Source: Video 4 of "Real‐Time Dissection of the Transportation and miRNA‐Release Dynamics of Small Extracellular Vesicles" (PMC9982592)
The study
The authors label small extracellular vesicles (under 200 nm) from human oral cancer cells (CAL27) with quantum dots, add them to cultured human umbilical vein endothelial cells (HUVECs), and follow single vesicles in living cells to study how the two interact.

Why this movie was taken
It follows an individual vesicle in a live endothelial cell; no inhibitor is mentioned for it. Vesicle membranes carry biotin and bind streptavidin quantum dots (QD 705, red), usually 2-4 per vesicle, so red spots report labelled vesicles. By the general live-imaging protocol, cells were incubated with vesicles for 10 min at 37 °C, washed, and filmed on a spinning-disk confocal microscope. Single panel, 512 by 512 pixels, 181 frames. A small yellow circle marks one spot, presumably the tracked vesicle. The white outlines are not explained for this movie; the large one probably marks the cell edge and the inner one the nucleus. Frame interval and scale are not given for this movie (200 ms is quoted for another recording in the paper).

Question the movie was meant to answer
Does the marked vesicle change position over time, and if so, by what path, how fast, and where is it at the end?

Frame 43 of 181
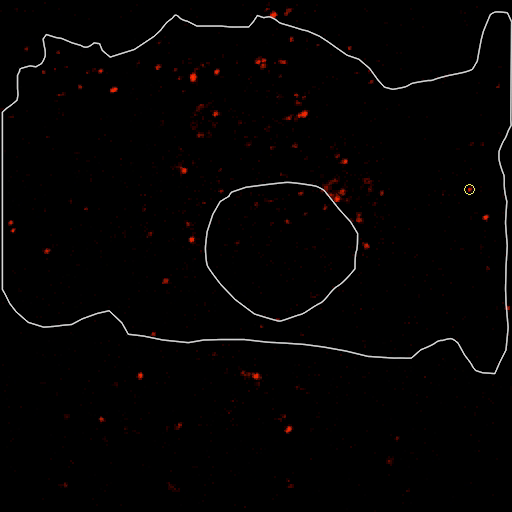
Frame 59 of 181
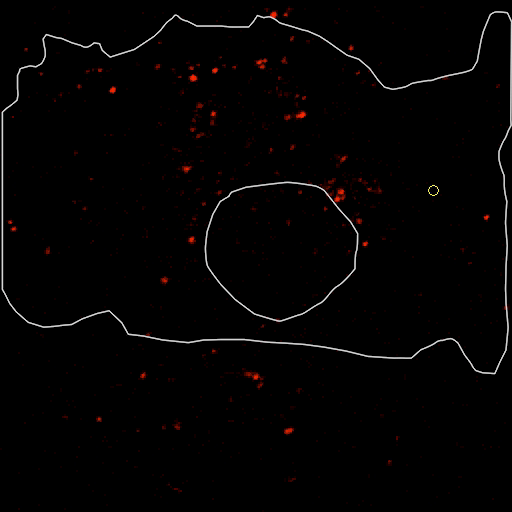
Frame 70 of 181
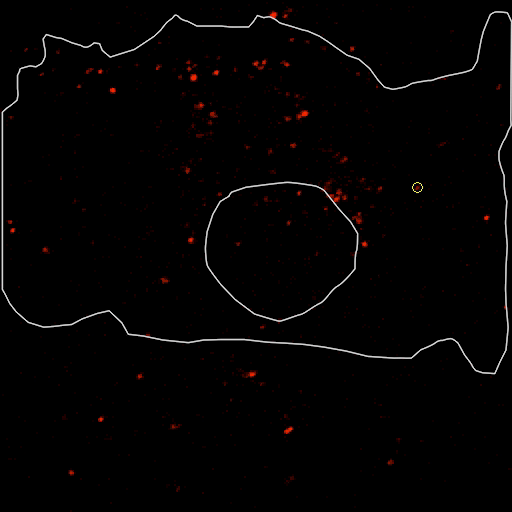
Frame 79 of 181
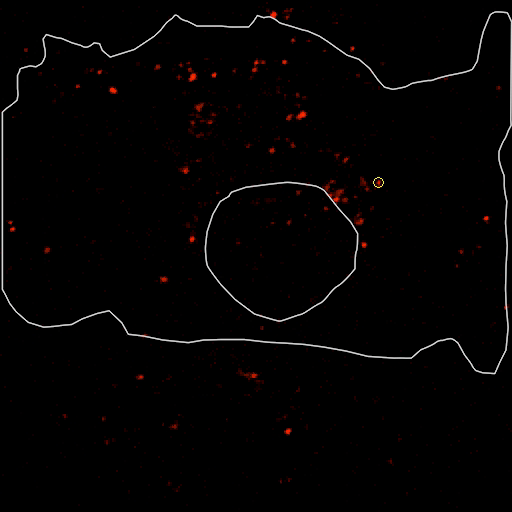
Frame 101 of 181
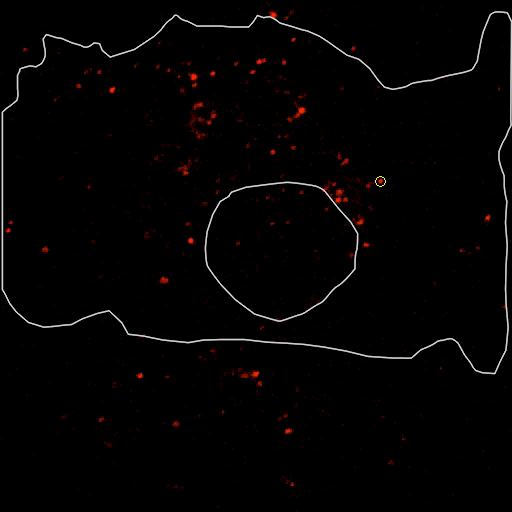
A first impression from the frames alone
The marked vesicle stops where another vesicle was already sitting, and that resident is then no longer resolved. Seen: before arrival a separate signal sits within about one circle width of the later stopping place (for example frames 52 and 62). The frame-79 note records two signals until 77, the arriving one brighter, with the older one unresolved at 78-79. The marked signal then stays within a small zone for the rest of the movie. Inference: the stop could be the moment the carrier docks with or fuses to a resident endosome, so capture by a partner rather than motor loss would end the run. It could also be overlap below resolution, a resident that blinked off, or an identity switch. This differs from the later encounter at 145-146, which separated again.

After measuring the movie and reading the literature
Stopped vesicle beside a fading neighbour, not merged
In the single event filmed, a tracked vesicle stops about one micrometre from another labelled spot, which then fades, briefly showing again as a separate spot and never adding its light to the traveller, so the movie gives no evidence that the two merged or that the neighbour caught the traveller.

The test that would settle this, endosome markers or two colours of vesicle with raw depth data, cannot be run on these files. The tests that can be run speak against merger, in one encounter in one cell.

The circled vesicle runs inward across an endothelial cell and stops at the outskirts of the perinuclear cargo. The first reader noticed another labelled spot already there, saw it go unresolved at frames 78-79, and suggested that docking or fusion ended the run.

The resident is real, near (378,189) from about frame 33 to 84. The traveller slows within 6.5-9 pixels of it, about 1 µm by the scale of Fig. 5b (inference), its path bending past the resident. The dimming is real too: Video 5, a crop of the same recording whose ring clears the place, shows 411 units falling to 43.

But a separate spot is back at 81 and 82, about 7 pixels from the marked one, then fades by about 88. The first reader named a separate resident after frame 79 as refuting. Brightness agrees: the marked vesicle reads 742 before and 778 over the next 20 unique frames, none above 1100 where the sum would be about 1280. Its earlier rise from 560 preceded contact. The later near-overlap at 145 shows that added light is measurable, and a synthetic resident is recovered.

Some measurements go against calling this mere coincidence. The drop is sudden, one unique frame after arrival. Five neighbours and the whole field did not dim with it, so it was not a general focus change. By the base rate, such a loss within three frames has about a 1% chance, within twelve about 4%, though the windows were chosen afterwards. On the other side, the resident was already weakening (r = -0.76), had read low at 39-42, and 13 of 48 similar tracks also end.

I therefore put independent blinking or a small local depth change at about 55%, a nudge by the arriving carrier at 20%, and capture by the resident at 8%. Cause of the stop and cause of the dimming are both untested. The one independent run sampled, Video 3, shows no resident at its slowing.

The paper already analyses the stop: with repeats removed, arrival is its stage 2/3 boundary, and the authors suggest trapping in perinuclear structures. I found no resident spot described in Figs 3, 5, 6 or the supplement text. Perinuclear tethering, slow-fast-slow transport and endosome docking are known. The stop is ordinary; the proposed merger is not supported.

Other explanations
1. Arrival or shared track movement pushed the resident out of focus or aside, about 20%. For: timing, resident-specific loss, fitted y wandering 186.5-190 at 81-84. Against: one event, no depth data.

2. Docking or fusion capture by the resident, about 8%. For: timing and nearness; the paper suspects trapping. Against: separate spot afterwards, ~1 µm separation, no summed light in 20 of 20 frames. Survives only if the resident's dots went dark as it joined.

3. Capture or tethering by an unlabelled structure (lysosome, ER, track end): untestable in one channel; it is compatible with the best explanation as the cause of the stop.

4. Overlap or ring overlay as the whole account, about 4%. For: the main-movie ring grazes the place. Against: Video 5's ring does not, and the drop remains.

5. Identity switch at arrival, about 3%. Against: the bright spot is continuous at 67-90. Earlier identity is less sure: the marked signal is nearly dark through much of 54-65.

6. Whole-field focus change, about 1%: rejected by neighbours and field signal, although one distant spot (214,114) did dip, 932 to 570.

The remaining ~9% is left open.

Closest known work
NEAREST: PMC9982592 (opened, source). Same run and same stop, with possible trapping by perinuclear structures. Left over: a labelled neighbour fading as the vesicle arrives, seen once and uninterpreted.

PMC9359993 (passages read): two-colour docking, kiss-and-run and fusion of endosomes in worm and HeLa cells. It is the known form of what was inferred; this movie lacks those markers.

PMC6362069 (passages read): quantum-dot-labelled virus in Vero cells, slow-fast-slow motion near the microtubule organizing centre. Same motion; no resident encounter in the passages read.

PMC9845747 (review, passages read): RNF26 on the ER holds a stationary perinuclear vesicle cloud, an ordinary reason to stop.

PMC8316374 (not opened, abstract opening only): SNX19 tethers endolysosomes to the ER and lowers motility.

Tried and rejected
Lasting summed light: 0 of 20 frames. Ring hiding the resident: rejected by the synthetic spot and Video 5. Whole-field focus change: rejected. Resident at the stopping point itself: averages put it about 7 px below, and nothing remains at the stop after the vesicle leaves at 130-131. At 131 the vesicle moves to about (378,188), the resident's old place, without a lasting jump in signal. A spot near (381,189) from about 161 may be the resident returning, but its identity across about 75 frames is unproved and it is not used.

Weak points: the first base-rate count was contaminated by outline pixels and redone; the redone linking can end tracks by error, so hazards are approximate. The spot-width fit failed, so sigma was set at 2 px; fitted marked amplitudes before frame 75 are unreliable and direct sums were used. Video 3 was judged by eye on sampled frames. Intensities come from compressed, contrast-adjusted video with a thresholded background.

